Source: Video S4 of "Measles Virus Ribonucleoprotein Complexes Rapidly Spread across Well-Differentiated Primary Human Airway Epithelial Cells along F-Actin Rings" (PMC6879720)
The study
The authors grow primary human airway epithelial cells from donor lungs into well-differentiated columnar sheets, infect them with recombinant measles virus, and study where viral components are located within and between cells, and their relation to the actin cytoskeleton.

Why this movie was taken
It is the live-cell part of the work. Cells were transduced with an adenoviral vector expressing LifeAct-TagRFP (red, labels F-actin) and infected 24 h later with MeV-RNPtracker, a measles virus that expresses, besides normal P protein, a GFP-tagged P protein (green) to mark viral ribonucleoprotein complexes (RNPs). No drug was added. Single panel, confocal, maximum projection of 10 planes (1 µm apart) at the level of the circumapical F-actin network. Numbers 1 to 5 label cells from nearest to farthest from the initial infected cell. Imaging began 48 h after infection; stacks were reportedly taken every 10 min over 16 h, but the file has only 37 frames, so the time per frame is uncertain. No clock is printed. Scale bar 10 µm.

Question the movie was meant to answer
Where is the RNP signal over time, relative to the numbered cells and F-actin, and does its position or brightness change?

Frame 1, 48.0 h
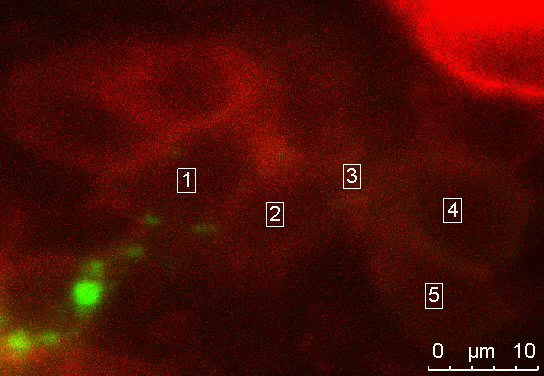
Airway epithelial cells form a columnar sheet, joined near their apical ends by adherens junctions that anchor a belt of F-actin around each cell. From other work, measles virus enters these cells through nectin-4, a junctional protein linked to actin by afadin, and spreads directly between neighbours, forming infectious centers. Its RNP is genomic RNA wrapped in N protein, with P tethering the polymerase; GFP-P marks RNPs, but also P gathered in inclusions where viral RNA is made. The experiment asks whether RNPs follow the circumapical actin into new cells.

At 48 h, infection is established on the side of cell 1 nearest the initial infected cell, and RNP material already reaches cell 1. One intense body nearly 3 µm across is probably a replication inclusion or a dense RNP cluster. Smaller, dimmer puncta extend from it in a broken line, the farthest elongated and lying between cells 1 and 2, as expected if RNPs lie along cell borders. Cells 3 to 5 hold no distinct RNP foci, but a very faint signal in the GFP-P channel already follows their LifeAct outlines. LifeAct does not leak into that channel, since the brightest LifeAct cell shows none, so a little viral P may already be there; autofluorescence is the alternative. LifeAct varies greatly between cells, probably from uneven transduction, and the faint borders here make it uncertain which cell owns each punctum. One frame cannot show direction of movement.

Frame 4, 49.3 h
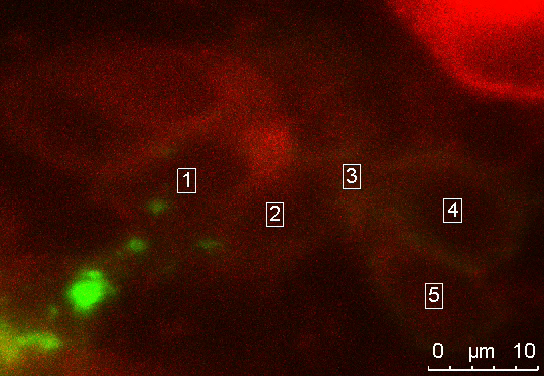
Viral P is collecting into fewer, larger bodies on the infected side of cell 1. The main body widens from just under 3 to about 3.5 µm, its brightest core more than doubles in area, and it closes on its nearest punctum until the two touch, while the two foci nearest the initial infected cell run together into one streak. In other work, measles inclusions are liquid-like and fuse, and N and P together are enough to build them (PMC7835873), so coalescence plus continued P synthesis is plausible, although overlap in the projection could mimic contact.

Smaller puncta shift by only 1 to 2 µm, at different times and in different directions: the one between cells 1 and 2 moves early and then stays, and the one nearest cell 1 moves late. This fits brief displacements of loosely held RNPs better than steady transport. A faint punctum, already present at 48 h, persists beside LifeAct on cell 1's opposite border. The LifeAct patch between cells 1 and 2 becomes rounder and brighter although LifeAct fades everywhere else, so the actin is remodelling, with no demonstrated link to RNPs. Cells 3 to 5 still lack distinct foci, but the faint outlines around them brighten while cells outside the infected group stay at background, as expected if GFP-P is starting to build up there.

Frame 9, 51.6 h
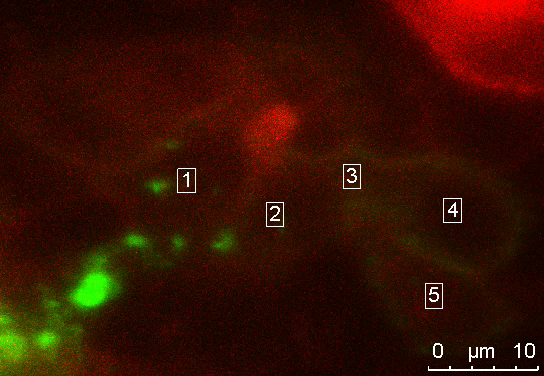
Viral P is now gathering beside cells 1 and 2 in a chain of small foci, while the largest body stays near its place and its bright core keeps growing. A new punctum appears within half an hour or so between two older ones, fades and returns, and by 51.6 h links them into a broken line toward cell 2. The focus between cells 1 and 2 enlarges, brightens and shifts about 1.5 µm toward cell 2. The focus nearest cell 1 moves nearly 2 µm in two steps with a pause between. RNPs probably stay loosely tethered near borders, with occasional displacement and local P accumulation. Drift through the imaged depth could explain the flicker.

The earlier fusion reading weakens: the main body's neighbour persists as a dimmer lobe, and the streak near the initial infected cell separates into foci again. The punctum beside cell 1's opposite border brightens. The LifeAct patch elongates and sharpens, without RNP foci joining it. Cells 3 to 5 lack distinct foci, but the faint signal outlining them keeps rising and has roughly doubled since 48 h, while neighbours outside the group stay flat. It lies on the LifeAct outlines without being LifeAct leakage, so it is probably low-level GFP-P around the cell cortex, already present before foci form.

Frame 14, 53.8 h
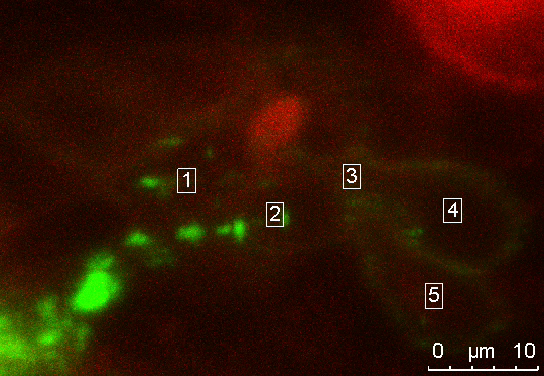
Viral P is now detectable as foci farther from the initial infected cell, in keeping with RNPs spreading along cell borders. A focus appears beside cell 2, nearly 5 µm beyond the chain, barely visible from about 51.6 h, clearer by 52.9 h and then brightening almost in place. A second emerges along the faint border near cells 4 and 5, weakly from about 52.4 h and distinct by 53.8 h. Neither can be traced arriving. This region already carried rising, diffuse GFP-P along its outlines, so RNPs too dim to resolve may have come first and gathered or recruited new P, though movement into the imaged planes is also possible.

The chain toward cell 2 also strengthens. Its middle punctum more than doubles in length and moves about 1.5 µm toward cell 2, while the leading focus separates into two by 53.8 h, suggesting that RNP clusters can divide as well as gather. The main body barely moves, as expected of a tethered inclusion or cluster. LifeAct dims in every cell, including the bright one without viral P, so bleaching rather than loss of actin is the likely cause. The new foci in cells 4 and 5 lie on or close to outlines shared by GFP-P and LifeAct, but no RNP is seen travelling along them.

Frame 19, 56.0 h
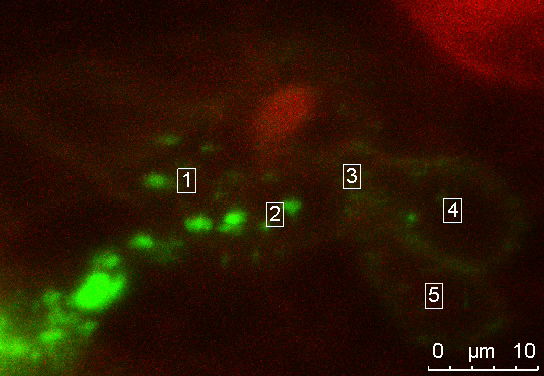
Viral P is persisting and building up beside cell 2. The focus on its far side enlarges and shifts about 1 µm, although the number label hid part of it earlier. The neighbouring LifeAct patch and the middle punctum shift by a similar distance in roughly the same direction, while the main body and cell 4's outline barely move. Some of this displacement is therefore probably local movement of the cells carrying their RNPs along, rather than transport of RNPs through them.

The two leading foci between cells 1 and 2 repeatedly merge and separate while changing orientation, so my earlier division reading weakens: they look more like tethered neighbours that jostle or overlap in projection. Dim puncta emerge on cell 2's side away from the LifeAct patch, possibly early P accumulation.

The focus near cells 4 and 5 fades, then a compact one appears over 1 µm away by 56.0 h. Their identity cannot be linked, so RNPs at this distance remain sparse and perhaps pass in and out of the imaged planes.

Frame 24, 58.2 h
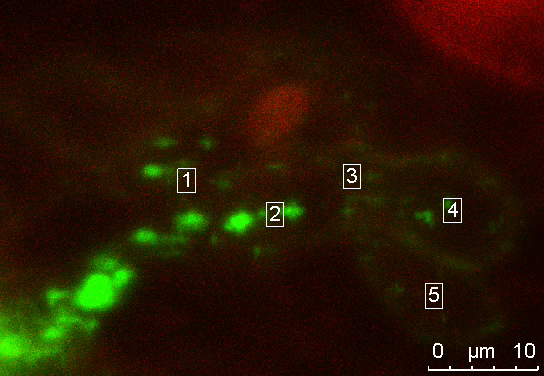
Viral P is now accumulating more persistently inside cell 4's outline. The focus there fades by 56.4 h, returns about 1 µm farther in as a short streak, then brightens and reaches about 1.5 µm with an irregular, lobed shape by 58.2 h. A second, fainter speck sits beside the number label from 56.4 h and also brightens, so two bodies are growing in this cell. Their persistence over several frames favours RNP clusters gathering P, perhaps the start of local replication, over my earlier suggestion of signal merely passing through the imaged planes. Fainter specks near cells 3 and 5, and one beyond the LifeAct patch from 57.3 h, come and go too much to judge.

The two foci leading toward cell 2 join by 56.9 h and stay one compact body, so lasting coalescence regains support. This body and the middle punctum move about 0.6 µm apart, which whole-tissue drift cannot explain; each is probably tethered separately. The main body, whose core has stopped growing, carried a shoulder from about 56 h; by 58.2 h it rounds up as the shoulder becomes a distinct lobe, so fission remains a guess. LifeAct offers no sign of RNP recruitment.

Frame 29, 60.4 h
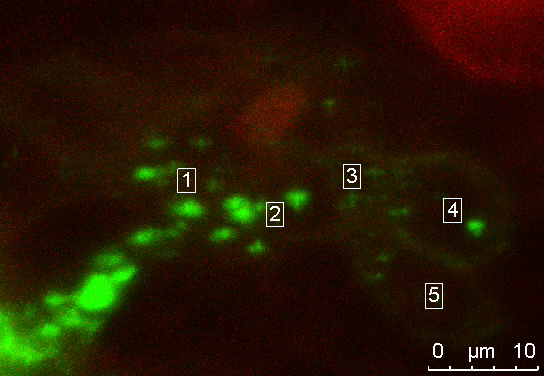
RNPs inside cell 4 are now mobile. Its brighter focus is gone from its old place by 58.7 h and a single bright body lies about 2 µm away, where the second speck already was, so the focus either moved onto that speck and joined it or faded as the speck grew. By 59.1 h the only bright body in the cell is nearly 5 µm farther on, at the far side, and it then stays there, shifting only 1 to 1.5 µm between frames. If it is the same body, a jump followed by jostling suggests brief transport and then loose tethering, and the idea of a settled replication site weakens.

The compact body beside cell 2 sheds a lobe at 58.7 h that is separate by 60.0 h and nearly 3 µm away by 60.4 h, while the remainder becomes bilobed. Coalescence was therefore not lasting, and this stepwise separation is the best evidence so far that RNP clusters divide. Small puncta brighten beside cell 2, and others now persist from frame to frame along the outline of cell 5 and at cell 4's near edge, so viral P keeps spreading. The main body stays put. The LifeAct patch dims in step with LifeAct elsewhere, which bleaching explains, and no detectable actin structure marks the focus's route through cell 4.

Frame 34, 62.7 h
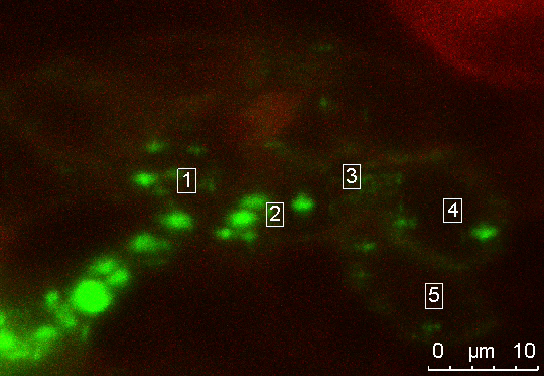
RNPs are now mostly shifting within small territories rather than advancing outward. In cell 4 the bright focus wanders back and forth in steps of up to 1.7 µm, yet ends only about 1 µm from its start, so loose tethering after the earlier jump gains support. The cell's far outline draws inward by about 1 µm, so some of this motion may be the cell's own. The focus between cells 1 and 2 moves about 1.5 µm back toward the initial infected cell, mainly from 61.3 h, while the one beyond cell 2 shifts slightly the other way; shared tissue drift cannot explain both.

The main body draws into a smooth sphere as its attached lobe becomes distinct by 61.3 h and separate by 61.8 h. Rounding suits a liquid-like inclusion under surface tension, though cell relaxation could contribute. Beside cell 2, small bodies draw back toward the bilobed cluster, whose lobes merge and separate again, weakening my claim of division there.

Fainter RNP foci now persist throughout the interval along the outline of cell 5, and one between cells 3 and 4 stays near the same place and brightens by 62.7 h, so small amounts of viral P are settling in the distant cells. The LifeAct patch fades with the rest of the LifeAct signal, with no RNPs gathering on it.

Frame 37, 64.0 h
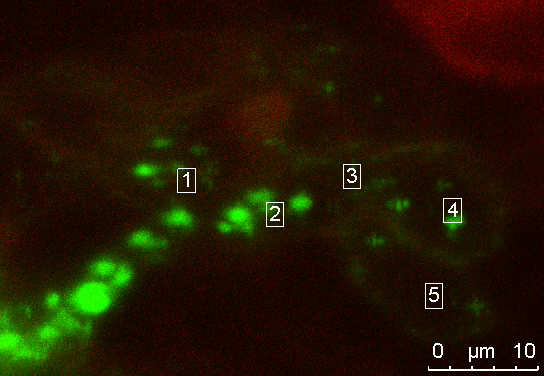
RNPs in the more distant cells are travelling again, while those near cells 1 and 2 stay almost anchored, so mobility differs greatly between clusters. If cell 4's bright focus is one body, it moves about 1 µm, then nearly 2 µm, back toward cell 5 and roughly parallel to the cell's faint outline. By 64.0 h it turns inward by at least 2 µm and lies partly behind the label. This growing, sustained displacement weakens my loose-tethering reading; intermittent transport by actin or microtubules is possible, but neither track is resolved.

In cell 5, a faint focus advances about 4.5 µm in steps away from the initial infected cell, while one between cells 3 and 4 persists and takes a different course, so shared drift cannot explain these movements. Small, dim puncta also persist beyond the LifeAct patch, suggesting sparse spread in that direction.

The main body barely changes, and beside cell 2 a small satellite blends into the larger cluster. The LifeAct patch rounds up without gathering RNPs.

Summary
From other work, measles virus spreads directly between airway cells without visible syncytia, probably through pores in their lateral membranes, and the same group describes RNPs moving along circumapical F-actin rings (PMC8384213). At 48 h, this movie shows GFP-P as one dense body beside cell 1, a short broken chain of puncta reaching between cells 1 and 2, and a faint signal around cells 3 to 5. By 51.6 h the chain lengthens and brightens. By 53.8 h foci are distinct beyond cell 2 and near cells 4 and 5, and the faint outlines of cells 3 to 5 have more than doubled before levelling off. A focus in cell 4 probably crosses that cell at about 59 h, and from about 60 h dim puncta persist in or near cells 3 and 5 and beyond the LifeAct patch.

The large body hardly moves but its bright core grows about fourfold until about 56 h, then holds, while clusters near cells 1 and 2 jostle, touch and separate. Viral P therefore builds up steeply near the source and stays sparse farther out. This fits local spread plus new P synthesis, although no RNP is seen crossing a border. Times carry the uncertainty of the frame interval: at 10 min per frame the whole movie would span only 6 h.

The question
Partly answered. Distinct RNP foci start on the infected side of cell 1 (48.0 h), extend to cell 2 (51.6 to 56.0 h) and reach the region of cells 3 to 5 as smaller, dimmer foci (53.8 to 64.0 h). RNP signal therefore both changes position and brightens, most strongly near cells 1 and 2. In cells 3 to 5 the faint GFP-P lies on the same outlines as LifeAct, and this match is lost when one image is shifted by 2 µm. LifeAct leakage cannot explain it, because the brightest LifeAct cell shows no GFP-P. This fits viral P at the actin-rich cell edge, but shared cytoplasm could look alike, and no focus is followed along an outline. Cell 4's bright focus lies inside its outline at 60.4 h, and the brightest LifeAct patch gathers no RNPs. LifeAct dims equally in the cell without viral P, so its fading is probably bleaching and says nothing about actin loss. Crossing between cells is inferred.

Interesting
1. Mobility differs between clusters: the main body stays put while cell 4's focus is displaced nearly 5 µm between frames (58.7 to 59.1 h). Large bodies may be anchored replication inclusions and small ones transportable RNPs. Moderately sure of the difference, less of the focus's identity, since two bodies were in that cell just before. Test: faster volumetric tracking with actin or microtubule drugs, plus viral RNA labelling.

2. Spread is uneven. GFP-P rises in cells 3 to 5 and in the cell on the far side of cell 1, while the brightly LifeAct-labelled neighbour and the dark cells bordering cells 2 and 5 stay at background through 64.0 h. In the companion fixed infectious center (Movie S1), dark cells also remain among infected ones. Cell type, nectin-4 level or junction geometry might channel spread. Low confidence in the cause. Test: stain nectin-4 and cell-type markers after imaging and map many infectious centers.

3. Diffuse GFP-P outlines cells 3 to 5 before foci appear there. Its rise, with neighbours flat, argues against autofluorescence, and in the companion fixed RNPtracker center (Movie S2) GFP-P and N protein together outline infected cells near the apical surface. Low-level viral P, or unresolved RNPs, may therefore arrive before visible clusters. Moderate confidence that it is GFP-P, low that it is RNPs. Test: N protein immunostaining or viral RNA labelling of the same cells after imaging.

